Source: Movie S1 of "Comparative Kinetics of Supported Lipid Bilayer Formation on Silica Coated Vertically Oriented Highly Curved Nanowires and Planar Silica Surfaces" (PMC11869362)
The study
No cells are filmed. The authors add lipid vesicles (POPC, mean diameter about 118 nm) to vertical silicon nanowires coated with 10 nm silica, or to flat silica glass, in a microfluidic channel, and compare how lipid bilayers form on the two surfaces.

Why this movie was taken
It is a fluorescence recovery after photobleaching (FRAP) test on the nanowire platform, done after vesicle addition. About 1% of the vesicles carried 1% of a lipid tagged with the dye Cy5 (Cy5-DOPE), the only label. Epifluorescence, one grey channel, one panel. The wires stand upright in a hexagonal array and guide light to their tips, so each bright dot is one wire seen end-on; a wire lights up when at least one dye-labelled vesicle or lipid is on its surface. Scale bar 20 µm. Frame interval and the time and position of the bleach are not given here. The movie number is inferred from the file order and the nanowire pattern.

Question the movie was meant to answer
After bleaching, does the fluorescence change over time, where, and how completely?

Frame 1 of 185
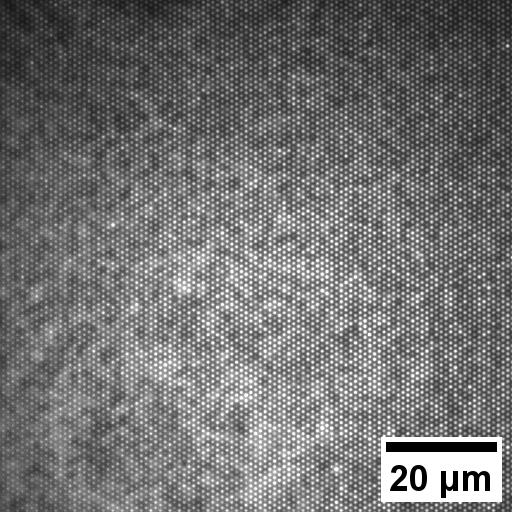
The system is a membrane made only of lipid: POPC vesicles have been added to silica-coated nanowires. In other silica systems, vesicles adsorb, deform and rupture, and their patches merge into a fluid bilayer held above the glass by a thin water film. Lipids can then trade places with their neighbours and diffuse sideways, at about 2 µm² per second in flat POPC bilayers made from fresh vesicles (PMC5521307). Here such a sheet would have to follow each wire's sidewall and the floor between wires to link them all.

FRAP tests that link. Light destroys Cy5 in one region, and signal can return only if unbleached Cy5-DOPE arrives from outside, through a connected bilayer or by new vesicles landing. Intact vesicles or isolated patches would leave the region dark.

Cy5-DOPE is now present on nearly every wire, since almost all tips are lit, and no sharply bounded bleached region is visible, so this is probably the pre-bleach state. With only about 1% of vesicles labelled, such broad occupancy is consistent with dye having spread between wires, but many vesicles per wire could give the same picture. Neighbouring wires differ in brightness; uneven dye loading, membrane area or light guiding could each cause this, while the broad dimming toward the edges probably reflects illumination. One frame cannot show mobility.

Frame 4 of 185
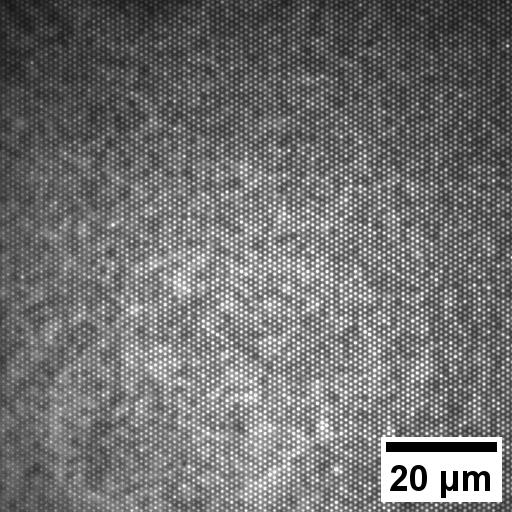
The membrane is still in its unbleached state: Cy5-DOPE remains on nearly every wire, no region has abruptly darkened, and the overall signal holds within about 1%, so imaging light has destroyed little dye over these frames.

Dye distribution is not perfectly fixed. Single wires brighten or fade slightly relative to their neighbours, while broader bright and dim patches, several wires across, stay in place; the small changes in the brightest cluster near the centre are within its normal flicker. Lipids exchanging between wires through a connected bilayer could produce such wire-to-wire change. At about one micrometre squared per second a lipid would cross the roughly 1 µm between wires in a fraction of a second on a flat path, and more slowly with detours along the sidewalls. However, the changes are small, and camera noise or dye still in vesicles, bound or floating nearby, could also contribute. Without the frame interval, this remains a hint of mobility; these frames serve mainly as a baseline for the bleach.

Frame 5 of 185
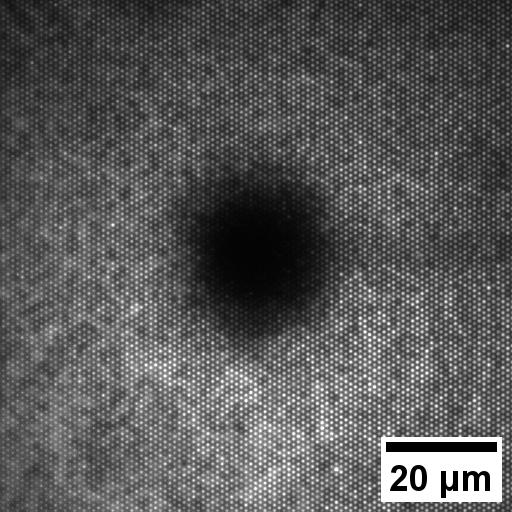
Cy5 has now been destroyed in a roughly round patch of membrane. Between these two frames the wires in the middle fell to about 3% of their signal, nearly black across about 15 µm, and the loss is still half as deep at about 30 µm across, thinning out by roughly 45 µm. Bleaching kills the dye's fluorescence; the POPC and dark Cy5-DOPE should still be there, so the hole is most likely in the label, not the bilayer.

Distant wires keep their brightness pattern but also lose about 14% of their signal. Scattered bleaching light, Cy5 driven into reversible dark states or a dip in lamp output could cause this; membrane loss would be an unlikely reason for so uniform a drop.

The near-black core means little working dye remains on those wires, so any later signal there must come mainly from outside. The edge fades over several wires, including the bright cluster noted earlier. A bleaching beam with soft edges would do this, but lipids mixing during or just after the bleach could also blur it.

Recovery cannot be judged yet. At one micrometre squared per second, refilling this patch would probably take about a minute or more.

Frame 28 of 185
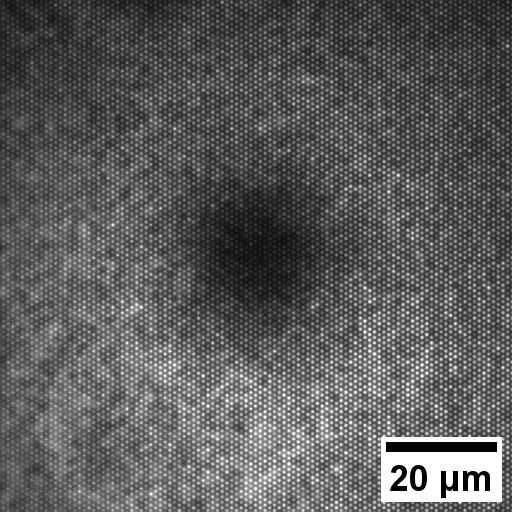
Fluorescent Cy5-DOPE is returning to the bleached wires, most likely because unbleached lipids diffuse in through a connected bilayer while bleached ones diffuse out. The core climbs from about 3% to 18% of its pre-bleach signal, and wires somewhat further out, 6 to 11 µm from the centre, rise a little more, so the dark core shrinks and its border softens. Just outside the hole, about 18 to 24 µm from its centre, wires lose signal instead, two to three times as much as distant wires do. Gain inside paired with extra loss outside is what two-way exchange predicts. Recovery is far from complete.

New vesicles should instead light scattered wires abruptly anywhere in the hole, which is not evident, and they would not dim the wires outside. Cy5 has reversible light-driven dark states (PMC10788918). In the first few frames distant wires regained about half of the signal they lost at the bleach while the core stayed near-black, so such rapid rebound, or a lamp change, explains little of the core's later rise.

The surrounding bright and dim patches persist. If lipids exchange freely between them, differences in membrane area or light guiding explain that pattern better than uneven dye loading does. Without the frame interval, no diffusion coefficient per second follows.

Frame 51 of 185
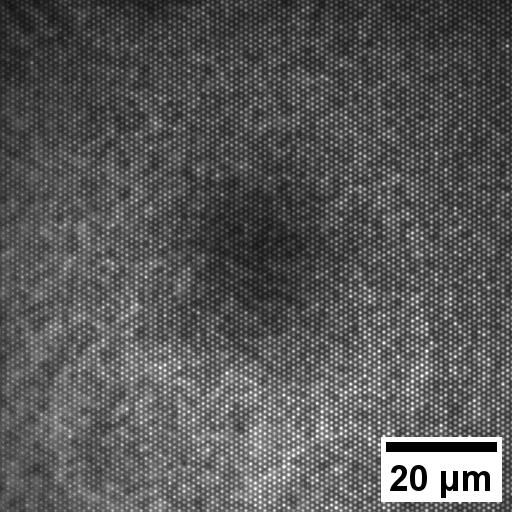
Unbleached Cy5-DOPE has now reached the middle of the bleached patch, and the label hole is filling by becoming shallower rather than being closed by a sharp advancing edge. Central wires that were barely visible now appear as distinct, dim dots, at about 31% of their pre-bleach signal, and the dark area blends into its surroundings. This is how diffusion smooths a concentration dip: lipids wander randomly, so net inflow follows the gradient and should slow as the gradient flattens.

Every core wire examined regains signal, so few wires seem cut off from the shared bilayer. The refilled core also shows largely the same brighter and dimmer wires as before the bleach, although its dye has been replaced. Each wire's relative brightness therefore seems to be set by its membrane area or light guiding, not by dye that happened to be stuck there. The rise is gradual, without scattered wires switching on, which again argues against vesicle landing as the main source. Slow return of Cy5 from dark states cannot be excluded for part of it.

The wires outside dim, most of all within about 30 µm of the hole's centre, where exchange with bleached lipid adds to dye loss from imaging light. The centre remains darker than its surroundings, so the final mobile fraction is still unknown.

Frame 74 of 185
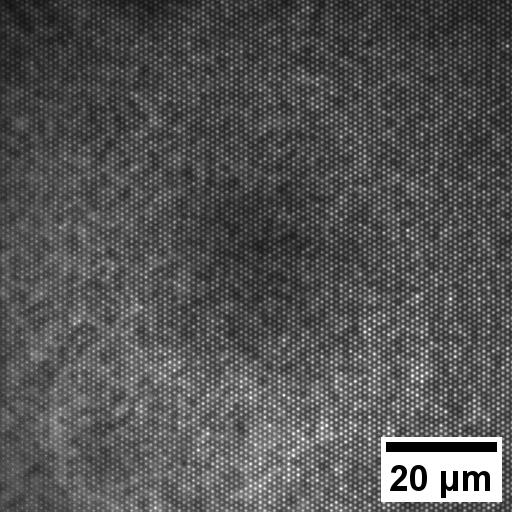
The label dip keeps flattening, but more slowly: the core wires gain only a little signal while the brighter wires around and below the hole lose some, so the contrast falls from both sides. Exchange through a connected bilayer predicts this, with bleached Cy5-DOPE leaving as unbleached lipid enters, and with net flow weakening as the gradient shrinks. The dip now fades into its surroundings without a clear rim.

Not all of that outer dimming can be exchange, because wires far from the hole also dim slightly; imaging light is probably destroying dye across the field. The core's absolute brightness therefore probably understates lipid inflow, and judging recovery needs comparison with distant wires.

Small clusters brighten and fade, but no wires in the hole switch on and stay bright, so vesicle landing remains unlikely as the main source. The centre is still the darkest part of the patch. Slow long-range diffusion could explain this, as could an immobile fraction; continued levelling would favour the former, a lasting plateau the latter.

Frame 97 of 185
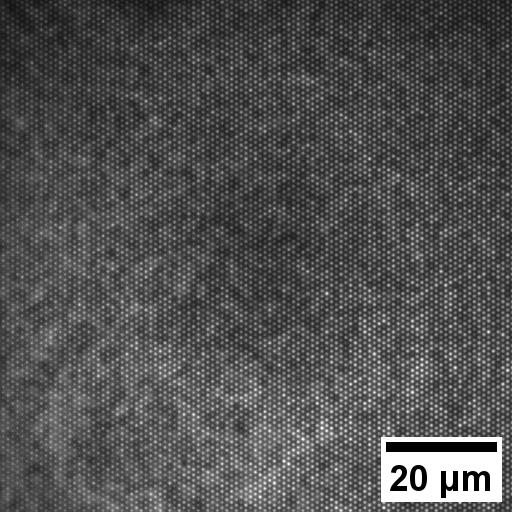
Exchange of Cy5-DOPE between the bleached patch and its surroundings continues. The central wires gain about a tenth more signal while distant wires lose about 5% and the bright wires below the patch about 7%, leaving a shallower dip. Measured against distant wires, the core rises from about 46% to 54% of its pre-bleach level, nearly as much as in the previous interval. Dye loss to imaging light alone would dim the core as well, so its gain means that unbleached lipid is still arriving. This favours slow long-range diffusion over a plateau set by immobile lipid, although the centre is still somewhat dim.

A dark spot about three or four wires wide in the bright region below the patch keeps its place and contrast throughout. If it were merely short of dye within a connected bilayer, lipids should fill so small a gap long before the much wider bleached patch. It is more likely a fixed local difference, such as poorly guiding or damaged wires, or membrane missing or cut off there. That supports the earlier suspicion that some of the lasting brightness pattern belongs to the wires rather than to lipid distribution.

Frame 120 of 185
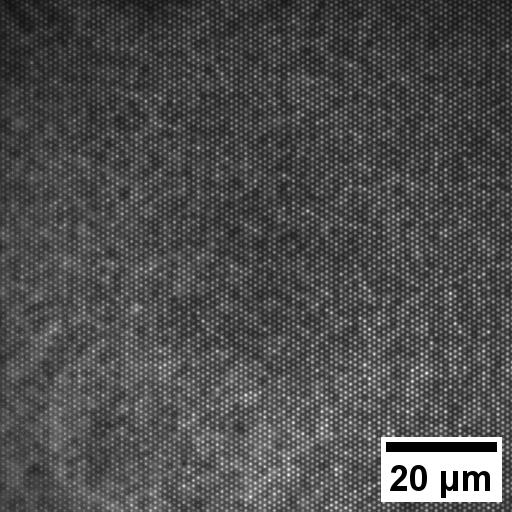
Cy5-DOPE exchange continues, now as a slow tail. The core wires gain about 4 to 5% while distant and lower wires lose about 5 to 6%, so the core rises from about 54% to 60% of its pre-bleach level when measured against distant wires. Single wires flicker more than this, but averaged over the roughly 200 core wires the levelling is clear. With so small a gradient left, each inflow of unbleached lipid is nearly matched by outflow, and continuing dye loss to imaging light hides much of the gain. The steady relative rise favours unfinished diffusion over a plateau.

The core now nearly matches the wires above it, but that is not full recovery: before the bleach, central wires were about one and a half times as bright as those wires, so complete exchange should restore that pattern, after allowing for overall dye loss, rather than merely erase the dip. The centre therefore probably still lacks working dye.

The small dark spot below stays put, again pointing to a fixed local difference. No wires in the core switch on and stay bright, so vesicle landing gains no support.

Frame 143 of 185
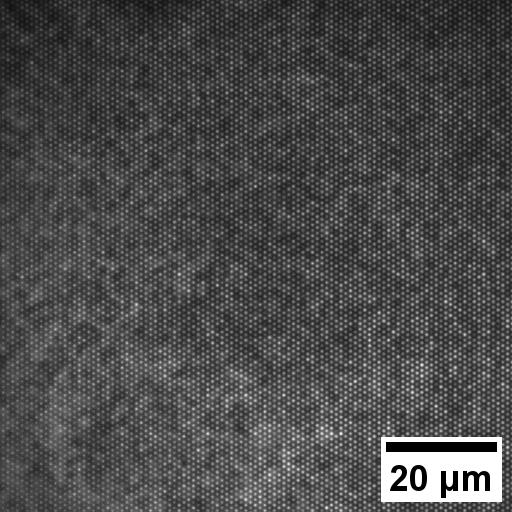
The membrane is approaching a steady state, but Cy5-DOPE is still levelling. The bleached core gains only about 2% while distant wires lose about 4% and the bright wires below about 6%, so the core rises from about 60% to 64% of its pre-bleach level when measured against distant wires. A small net inflow therefore still offsets the dye lost to imaging light in the core, and there is no true plateau yet.

The lipids have not stopped moving either, as far as the flicker shows. Individual wires, inside and outside the old hole, brighten and fade by about 8% within one to three frames, nearly independently of one another, while the broad pattern stays. Since 1% of vesicles carried 1% dye, only about one lipid in ten thousand is labelled if mixing is complete. Each wire may then hold few enough dyes for random arrivals and departures to make it flicker. A lamp or focus change should instead move many wires together; camera noise or drifting vesicles could contribute.

The small dark spot below persists, so its cause remains local and fixed.

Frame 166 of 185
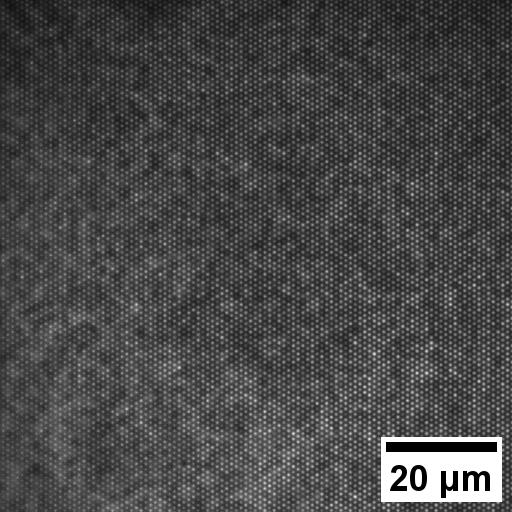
The membrane stays near its steady state. The old bleached core now loses about 2% of its signal, against about 4 to 5% for distant wires and 6% for the brighter wires below it, so the remaining dip is barely distinguishable from the ordinary patchiness. Imaging light should destroy dye fastest where illumination is strongest, and the brightly lit wires below do fade faster than dim ones. The core sits in bright light too, yet it fades least, so a last net inflow of Cy5-DOPE is probably still partly replacing what is lost. The core's rise relative to distant wires has slowed to about two percentage points over the interval.

Compact bright clusters flicker by a few percent but keep their places, which suggests a fixed property of those wires rather than stuck or departing vesicles. The small dark spot also keeps its place and average contrast, so its cause remains local and fixed.

No group of core wires remains black, which argues against a large isolated membrane area there. The mobile fraction still needs correction for dye loss, and for its unevenness across the field.

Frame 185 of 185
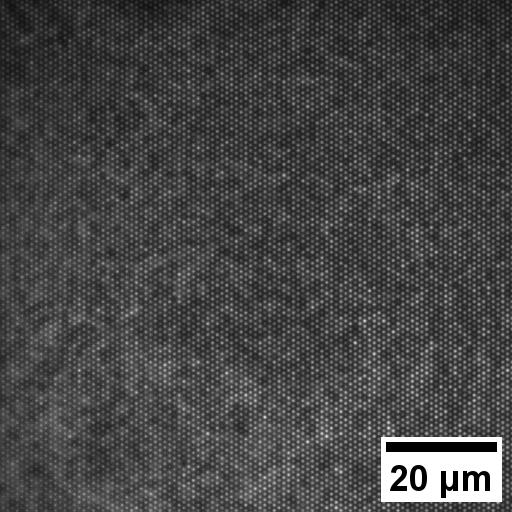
The membrane ends the movie near steady state: the old bleached core loses about 1 to 2% of its signal while distant wires and the bright wires below lose about 3%, so the dip is still levelling very slowly. A small wire group at the bleached patch's lower edge brightens for a few frames, then fades. Chance dye clustering or a passing labelled vesicle could do this, but no lasting vesicle addition is evident. The small dark spot keeps its place and contrast to the end.

Across the movie, Cy5-DOPE signal returned gradually, earliest near the hole's edge, and reached all core wires, while wires just outside lost extra signal. The best explanation is diffusion through bilayer continuous along wires and floor, rather than isolated vesicles. The core ends at about 43% of its pre-bleach signal and distant wires at about 64%, so roughly two thirds of the gap between core and distant wires has closed. The core has not regained its pre-bleach prominence, mainly because the bleached dye has spread over much of the field rather than disappearing from it, and because imaging probably destroys dye faster in the brightly lit centre. Simple diffusion with nearly all lipids mobile, about 0.9 to 1 µm² per frame, is enough to reproduce the filling, so a large immobile fraction is not needed. Frame times would be needed to turn this into a diffusion coefficient per second.

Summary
POPC vesicles on silica-coated nanowires appear to have become a shared membrane in which lipids diffuse sideways from wire to wire, along sidewalls and probably across the floor between them. Cy5-DOPE reports this mixing. Only frame numbers are available as times. In frames 1-4 nearly every wire carried dye. Between frames 4 and 5, bleaching cut Cy5 signal to about 3% in a near-black core about 15 µm wide, with half-depth loss about 30 µm across; distant wires also lost about 14%, and about half of that came back within a few frames while the core stayed dark. By frame 28 the core had risen to 18% and shrunk, while wires just outside the hole lost extra signal; by frame 51 the central wires were distinct again, at 31%. From frame 74 the dip flattened more slowly, as expected when a diffusive gradient weakens. The core's own signal levelled off near 44% from about frame 120 and then fell slightly, but relative to distant wires it kept rising, ever more slowly, to the end. Meanwhile wires across the field dimmed, probably because imaging light destroyed dye. Gradual filling paired with loss outside fits lipid exchange through a connected bilayer better than isolated vesicles or newly landing ones.

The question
The movie clearly shows that fluorescence changes over time and where: Cy5 signal vanishes from the central patch at frame 5, then returns to all core wires, earliest near the edge, while wires outside the hole dim. How completely: the core ends at about 43% of its pre-bleach signal and distant wires at about 64%, so relative to them the core climbed from 4% to about 66-67% and was still creeping up. The shortfall does not require much immobile lipid. Simple diffusion with uniform imaging loss and 94 to 100% mobile lipid reproduces the filling, at about 0.9 to 1 µm² per frame. Two effects keep the centre low: the bleached lipid is spread over much of the field rather than removed, and brightly lit wires lose dye faster than dim ones, so distant wires are an imperfect reference. A companion bleaching movie without wires, probably the flat-silica control, levels off at a similar 55-60% by the same measure. Without the frame interval, no diffusion coefficient per second follows, and the mobile fraction remains a model-based estimate.

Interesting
First, the refilled core regains its old pattern: the wires and small patches that were brighter before the bleach are brighter again, nearly as faithfully as in unbleached areas. A bright cluster at the patch's edge likewise stayed brighter than its neighbours throughout, although its signal fell with theirs. Those wires probably hold more membrane or guide light better, rather than carrying stuck vesicles. Confidence is fairly high that the cause is fixed, and low on which; electron microscopy of the same wires would test it.

Second, a small dark spot, three or four wires wide below the patch, lasts with unchanged contrast from frame 1 to 185 while the far wider bleached patch fills. It could be damaged wires or missing or disconnected membrane. Confidence is fairly high that its cause is local and low on which; a soluble dye would test light guiding, and bleaching beside the spot would test connection.

Third, single wires flicker by about 8%, fading within one to three frames and nearly independently of one another, while the broad pattern stays. Few dyes per wire, constantly exchanged, could cause this. Confidence is low, because camera noise also flickers; fluctuation analysis at several dye fractions, with immobilised dye as control, would test it.

